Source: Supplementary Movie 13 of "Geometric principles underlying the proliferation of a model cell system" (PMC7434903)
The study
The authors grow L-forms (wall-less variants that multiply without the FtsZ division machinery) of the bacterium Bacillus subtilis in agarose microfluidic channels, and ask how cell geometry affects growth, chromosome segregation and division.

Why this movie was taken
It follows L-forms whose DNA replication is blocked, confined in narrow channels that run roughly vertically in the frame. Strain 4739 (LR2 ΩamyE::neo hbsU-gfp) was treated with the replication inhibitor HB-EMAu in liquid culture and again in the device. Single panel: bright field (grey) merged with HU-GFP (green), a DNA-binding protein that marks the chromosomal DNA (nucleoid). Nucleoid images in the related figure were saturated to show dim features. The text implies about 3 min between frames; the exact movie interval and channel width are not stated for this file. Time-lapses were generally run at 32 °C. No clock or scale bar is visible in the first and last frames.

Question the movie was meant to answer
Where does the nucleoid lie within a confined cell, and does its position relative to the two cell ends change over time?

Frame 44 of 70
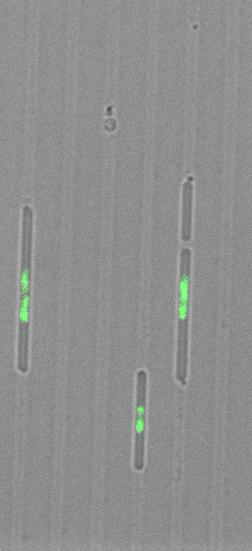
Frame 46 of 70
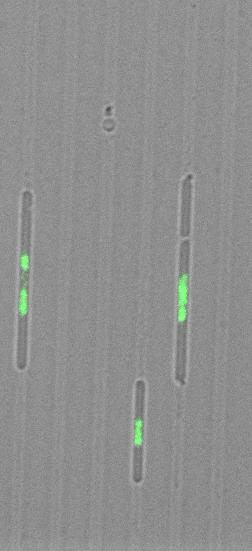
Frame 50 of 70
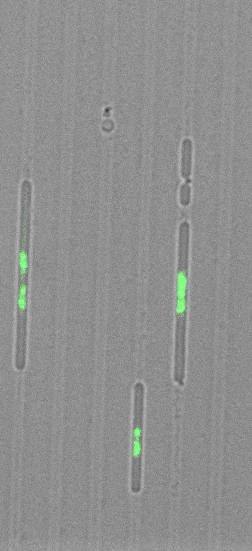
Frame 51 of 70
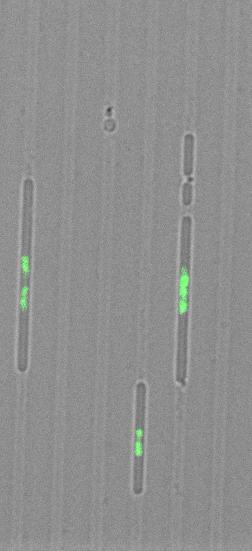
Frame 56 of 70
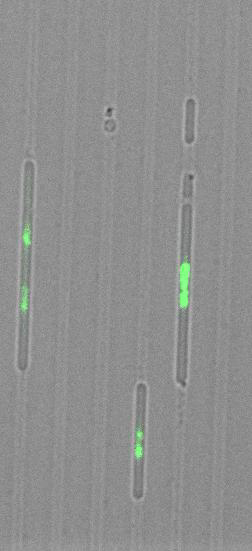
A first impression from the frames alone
After division, new length goes almost only to the small DNA-free end; then recentring stops short of the middle. Rough contact-sheet lengths of the DNA-free segments (new-end side versus old-end side, in display units) are about 15 vs 68 at frame 42, 27 vs 61 at 44, 34 vs 60 at 46, 42 vs 59 at 48, 53 vs 68 at 51 and 65 vs 85 at 62. For about six frames the larger segment does not grow, and even shrinks, while the cell lengthens by nearly a fifth. Roughly two thirds of the imbalance goes in those frames, then a residual offset persists. Part of the shrinkage is the nucleoid spreading, and recoil contributes at first. This looks like relaxation with a measurable time constant followed by a stall. One inference is that DNA filling the channel separates two crowded compartments that equalise quickly when very unequal but exchange material slowly near balance. Growth at the freed tip alone is the main alternative, because the old end is plugged by debris.

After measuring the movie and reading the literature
Off-centre DNA slides back after lopsided division
When a confined wall-less bacterium pinched off a DNA-free piece right beside its DNA, the DNA slid back towards the far end within about 20 minutes but stayed slightly off-centre, as the source paper already plots for this same cell.

What drives the movement is untested: these images mark DNA and outline, not crowders, membrane or flow. The movement itself is real in the one cell and one division the finding describes.

The replication-blocked cell divides between frames 41 and 42 beside its nucleoid. By frame 47 the new-end DNA-free side has grown from 16 to 40 px and the old-end side has fallen from 73 to 63 px while the cell lengthened 15%. The old end stays within about 2 px, the nucleoid centre moves 10 px towards it, and nucleoid spreading is 4-6 px across thresholds. Tip growth alone therefore fails for this cell. A further 9 px drop of the old-end side occurs in the division interval, consistent with mechanical recoil (inference).

The relaxation fits a time constant of 2.6±0.4 frames (about 8 min) with a 19 px plateau, strongly preferred over decay to zero, although the values shift with the window. The plateau does not hold: the imbalance climbs to about 28 px by frames 57-63. The cell was also off-centre in the same direction before division (10.6±4.8 px, 16 px at frame 41), so part of the residual may be old bias, though the plateau lies above that mean.

Generality is limited. In Movie 12, a cell with an extended nucleoid, the new-end side recovers preferentially after 3 of 3 divisions, but the old-end side shrinks in only 1 of 3, no event favours a plateau, no recoil step appears, and time constants are longer or unconstrained. In the third event nucleoid shortening supplies most of the gain. These series are short. In Supplementary Fig. 5c, read from the plot, the old-end side shrinks and the curves flatten off-centre, yet the earlier bias was opposite. Overall: preferential recovery 5 of 5 events, old-end shrinkage 3 of 5, levelling off-centre 2 of 5. Two compartments that exchange quickly, then stall, is thus not established; a two-sided push on the nucleoid plus growth is enough.

The source paper already shows it. Fig. 6b plots both distances for this cell, including the dip and the leftover offset, and the text describes the abrupt reversal, its speed, and doubts about entropic models. Supplementary Fig. 5 adds a second cell. Fig. 5e shows the Movie 12 cell for another purpose. E. coli work relates crowder exclusion and slow nucleoid relaxation to a new-pole offset. What is left is one single-cell fit and a remark on the residual, so I score it low.

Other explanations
1. Tip growth alone. Against, in this cell: the old-end side loses 9.5 px, symmetric spreading explains about 2, and the centre moves 10 px. Rejected as sole cause for this cell (under 5%). For Movie 12 it is not excluded: the first two events do not show shrinkage, and in the third most of the gain comes from compaction (f36-41: new side +25, old side -7, cell +1, so nucleoid about -17 px).
2. Uniform growth carrying the nucleoid: predicts a constant fraction. Against: offset -0.229 to about -0.07 in six frames here. But the old-end side in Movie 12 event 1 grew almost exactly with the cell.
3. Mechanical recoil at scission: the old-end side drops 8.9 px in the f41-42 interval here, about 4 units in Supplementary Fig. 5c, but +1, -2, -2 px in Movie 12. Likely contributes here; about 10% as sole cause since movement lasts about five more frames.
4. Plugged old end: does not predict movement towards it.
5. Residual as return to the earlier bias (about 45%): same sign and similar size at f41 (16 vs about 19 px). Against: above the f30-41 mean of 10.6; in Supplementary Fig. 5c the earlier bias was opposite (about 169 vs 108).
6. Drift/threshold/display artefact: excluded for the main result by within-cell distances and three thresholds.

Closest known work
PMC7434903 (source; opened by keyword passages and figures) is nearest: same cell, same two distances plotted. Left as new: only a single-cell fit and a remark on the residual.
PMC12187137 (opened, keyword passages): E. coli polysome-nucleoid exclusion, with a nucleoid offset to the new pole at birth reproduced by slow nucleoid relaxation. Similar idea; walled cells and no abrupt displacement by division beside a single nucleoid.
PMC6680996 (opened, keyword passages): simulated nucleoid localisation among crowders, with the coil pressed to the wall near jamming; equilibrium, no post-division kinetics.
Wu et al. (source ref. 26): known only through the source text, not opened.

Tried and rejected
A reproducible time constant across events: rejected, fits differ two-fold or are unconstrained. A general recoil step: seen here, absent in 3 of 3 Movie 12 events. Movie 12 third event as proof against tip growth: withdrawn, nucleoid shortening supplies most of the gain. Second tracker on three cells failed; width/volume test unstable; bright-field texture line may be green bleed. Left and mid cells as undisturbed controls gave noisy offsets in late frames. Movie 12 after f44 not interpreted (pearling). Searches match titles and abstracts only and found no separate report of these kinetics.

